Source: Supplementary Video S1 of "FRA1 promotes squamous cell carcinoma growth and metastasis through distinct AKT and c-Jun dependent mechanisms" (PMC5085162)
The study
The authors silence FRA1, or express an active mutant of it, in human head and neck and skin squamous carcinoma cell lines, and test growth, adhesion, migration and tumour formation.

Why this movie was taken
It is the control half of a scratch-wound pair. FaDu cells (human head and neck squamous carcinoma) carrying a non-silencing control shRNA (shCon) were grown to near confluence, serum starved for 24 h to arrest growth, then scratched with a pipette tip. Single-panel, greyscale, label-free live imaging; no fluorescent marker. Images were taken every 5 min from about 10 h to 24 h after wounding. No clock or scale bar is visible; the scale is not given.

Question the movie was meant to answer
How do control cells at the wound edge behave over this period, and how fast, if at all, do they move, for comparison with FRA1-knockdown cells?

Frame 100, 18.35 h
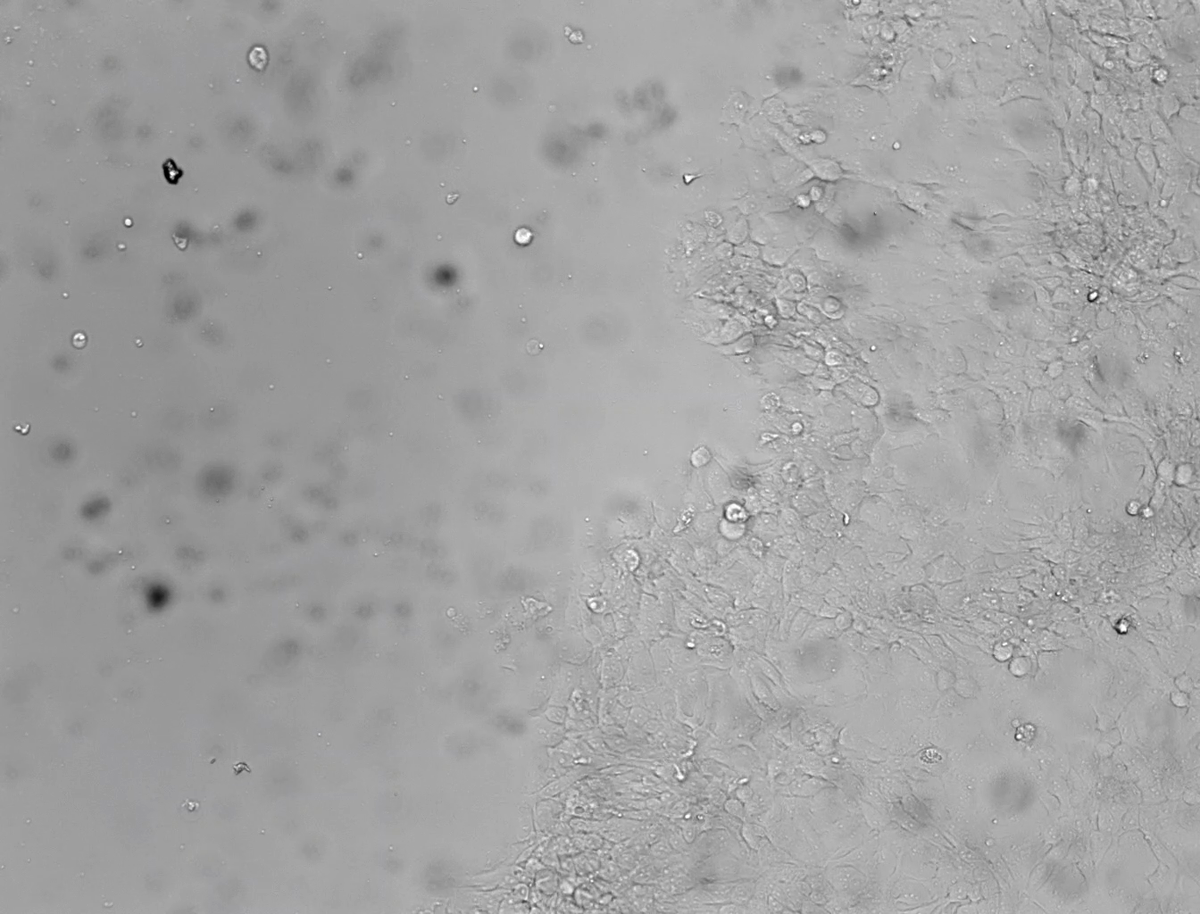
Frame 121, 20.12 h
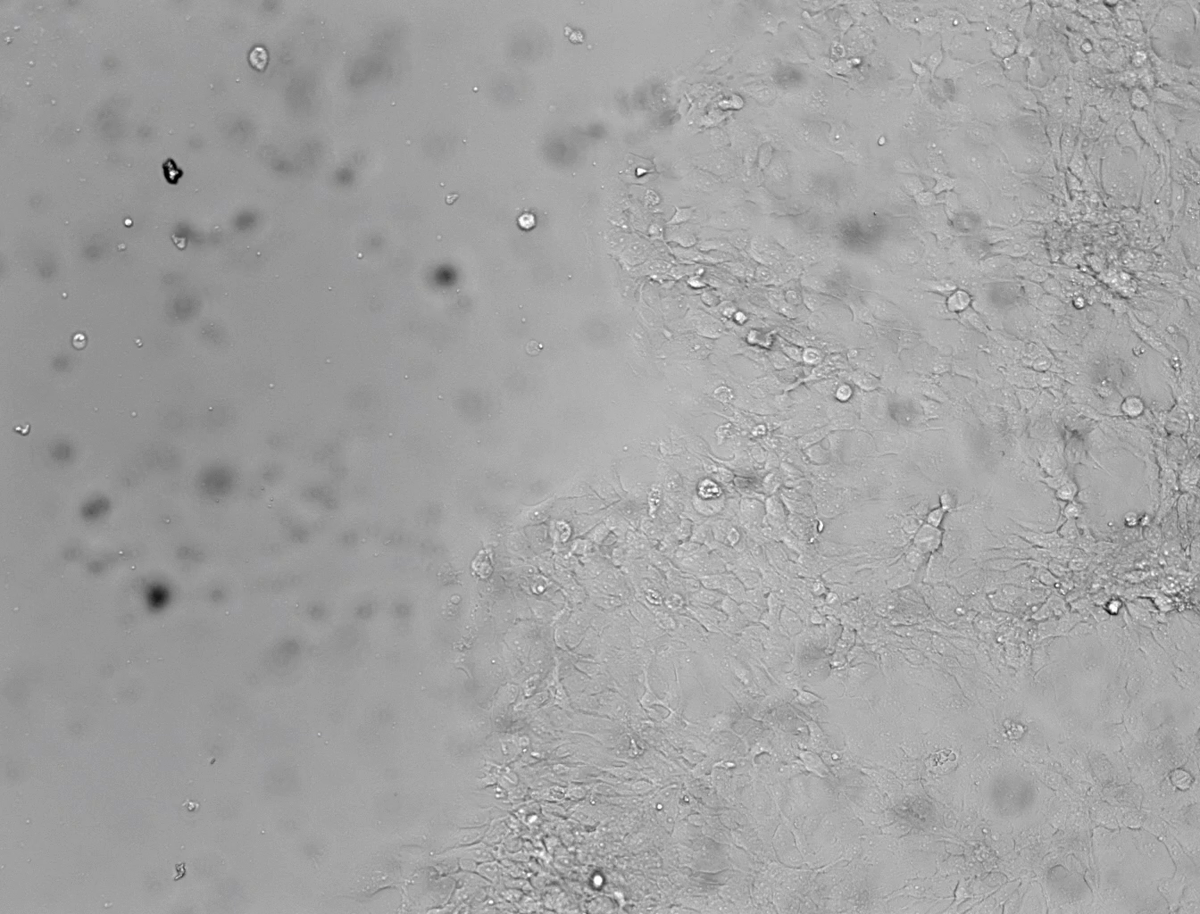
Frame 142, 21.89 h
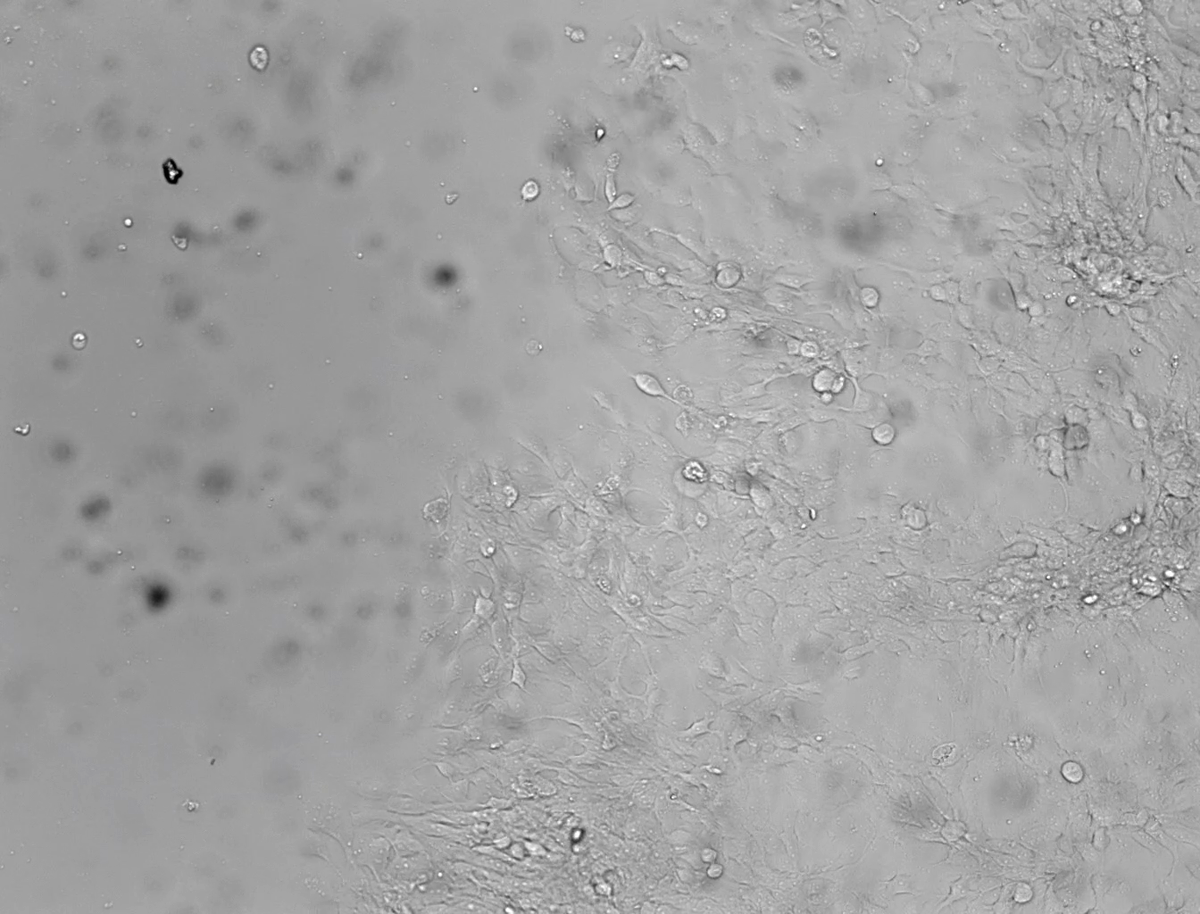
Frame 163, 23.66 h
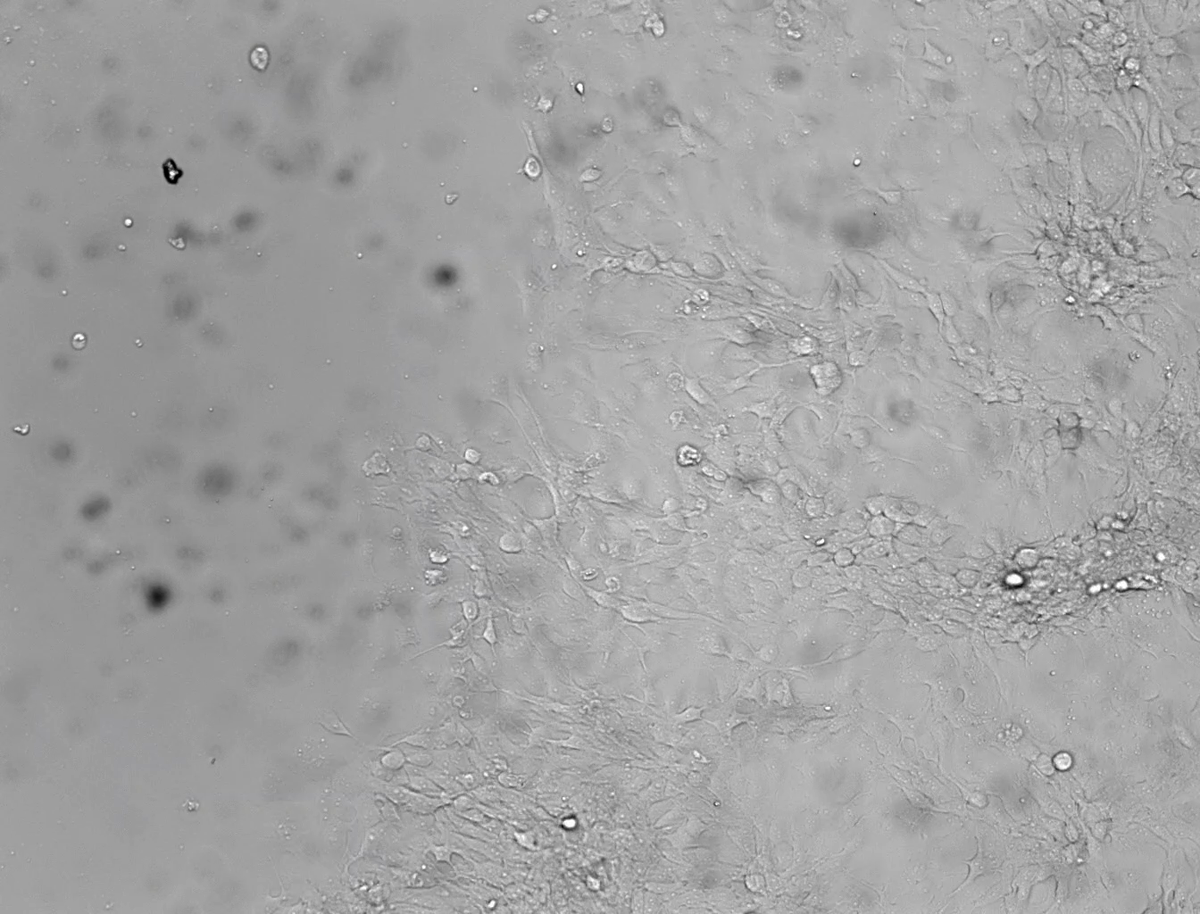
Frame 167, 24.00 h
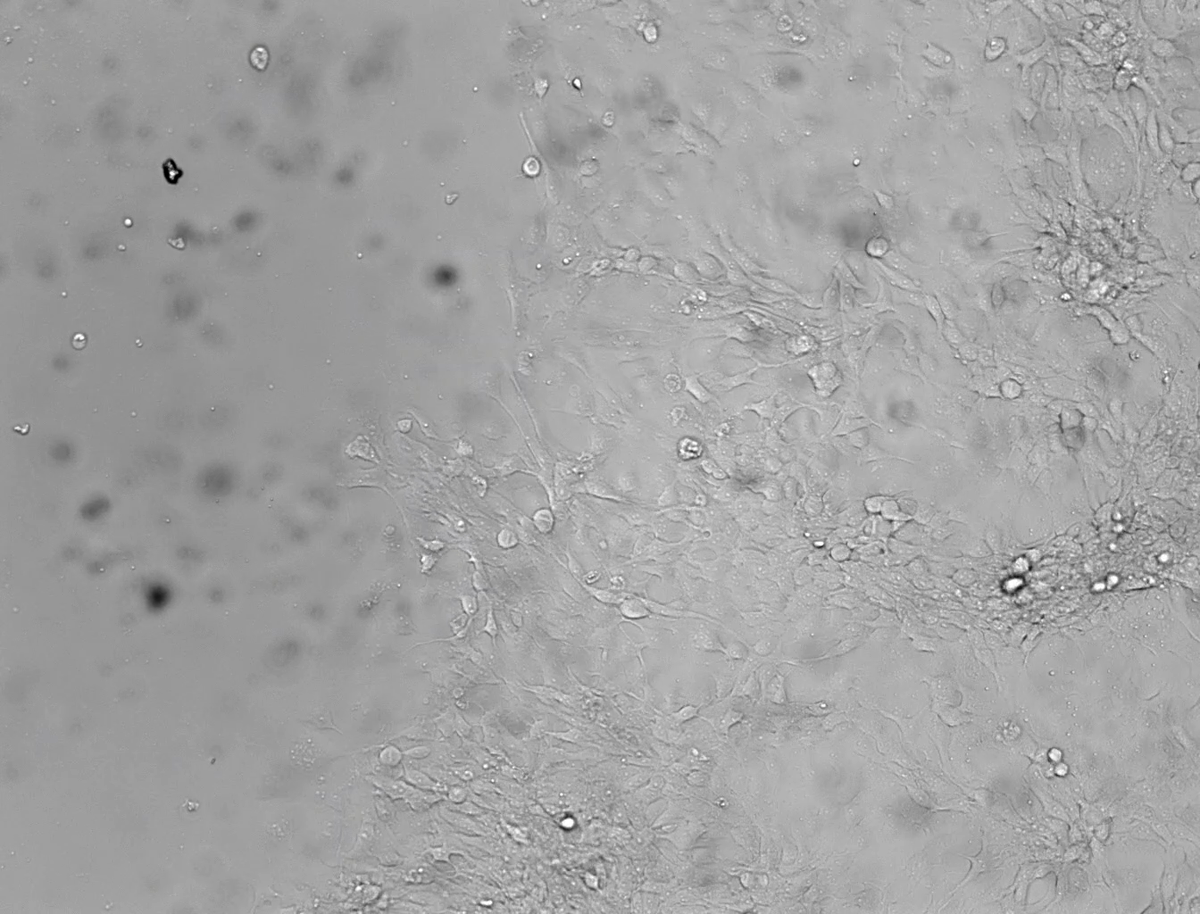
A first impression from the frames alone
Interior material reverses away from the wound late on while the front keeps advancing. Seen across the contact sheets: the dark landmark rides toward the wound until about 21.5 h. It then stalls, slips back and shifts sideways toward the thick deep band, although the lower lobe's tip still advances. The granular body also stops gaining toward the wound from about 22.4 h and drifts toward the former bay. The two kept a nearly constant separation from about 17 to 20.8 h, then end roughly a third farther apart. Inference: the sheet stops behaving as one towed layer. Its interior is stretched between a front still pulling forward and a condensing band pulling backward. This refines the earlier picture of simple front-led traction and could help explain why the front slows after about 22 h. The landmark looks double from about 22.7 h, so its identity is not fully certain.

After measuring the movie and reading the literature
Cells behind a healing edge briefly pulled backward
In one film of a cancer-cell sheet closing a scratch, a patch of cells behind the edge turned round once, for about an hour and a half, and moved backward into a clump forming deeper in the sheet while the nearest part of the edge kept moving forward.

What cannot be shown comes first: this is one event in one control movie, with no force, myosin, adhesion or height data, so its cause is untested.

The reversal itself is real. The small dark landmark is one particle with a companion, followed without a break. It moves towards the wound until about 21.5 h, then about 16 px back and 27 px sideways. The granular body stops gaining at about 22.1 h. Their separation, 110-120 px until 21.6 h, reaches 155 px at 23.6 h.

The cells move with them. At about 21.7-22.8 h, 93% of 45 interior features moved backward, against none of 73 in the front lobe and 3% of 99 in the upper sheet. Velocimetry agrees in sign at every window and lag tried, but its speed drops at long lags, so the displacements are safer than the speeds. Drift is at most 0.5 px.

The shape of the flow is the useful addition. From 16 h on, only at 21.5-23 h does material flow in from all four sides to one place, the end of the dense band. The reversal starts there at about 21.5 h and about 0.6 h later 240-330 px away. Onset follows distance from that place, not position from the front, which argues against an ordinary wave from the front. The effect is local: the mean flow hardly reverses beyond 280 px, and the next ring out breaks the order. Texture at the node nearly triples while a reference patch stays low, and bright bodies and a ridge appear. By 23 h the organised inflow ends and forward motion partly resumes, though scattered backward windows remain.

The best reading is a brief local condensation drawing its surroundings inward while the lower front lobe crawls on. Active pull is likely but inferred; delamination remains possible. Two parts of the first inference fall: the change is a pulse, and it does not explain the slowing front, which slows before the reversal and most after it. The upper front lobe may have paused at 22-23 h, but that measurement is noisy.

The companion movie shows no such patch, but its sheet barely moves, so nothing follows about FRA1. The source paper gives edge velocities and stills only.

Local backward flows in advancing MDCK sheets are described in the nearest paper opened, and abrupt condensation in RAS-transformed islands. What is left is a well-measured single example in a squamous carcinoma scratch wound.

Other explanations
1. Only loose bodies moved (below 3%): rejected; 93% of 45 interior features also reversed.
2. Particle swap (below 2%): rejected.
3. Drift, focus or static-debris bias (below 3%): regions move opposite ways at once and debris is stable. A small focus contribution to the texture rise at the node is not excluded.
4. Ordinary velocity wave or oscillation from the front (about 10%): for it, the same boxes slowed at 18.5-19.5 h. Against it, onset follows distance from the node and not position from the front, and inflow is four-sided.
5. Recoil or delamination after loss of adhesion, for example under serum starvation (about 20%): no hole or free edge is seen, but label-free images cannot exclude it.
6. Extrusion or death of a few cells as trigger (compatible with the best reading): bright round bodies appear, fate unknown.

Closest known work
Nearest, PMC11378474 (opened; review): in spreading MDCK monolayers, active de-wetting is only local, as local backward cell flows; colliding forward and backward flows build compression. Same: local backward flow inside an advancing sheet. Left as new: a timed, four-sided inflow to one place in a squamous carcinoma scratch wound, n = 1.
PMC8514103 (opened): RAS-transformed MCF10A islands contract abruptly into a 3D aggregate, dependent on myosin. Same kind of condensation; differs in confined islands on soft gel.
PMC5990758 (opened): waves travelling back from the front, period about 2 h, reversal mainly in the moving frame. Differs in origin.
PMC4109844 (opened): backward waves of acceleration, strain and coordination in wound assays; no inflow to a node in passages read.
PMC13404738 (opened): tissue-wide extension-contraction in gap closure; late contraction at the front.
PMC3167843 (abstract only): retraction at denudation shows tension in the sheet.

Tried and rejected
Rejected by test: particle swap, drift, debris bias, window and lag as source of the sign, loose bodies only, a front-origin wave as sole cause and choice of node centre.
Came out against the first reader: reversal explains front slowing (fits are unreliable at 16-19 h, where the threshold front jumps).
Came out negative: a second sink at the upper dense band; a backward patch in the companion movie. Ten literature searches found no report of this exact event, which is not proof of absence.

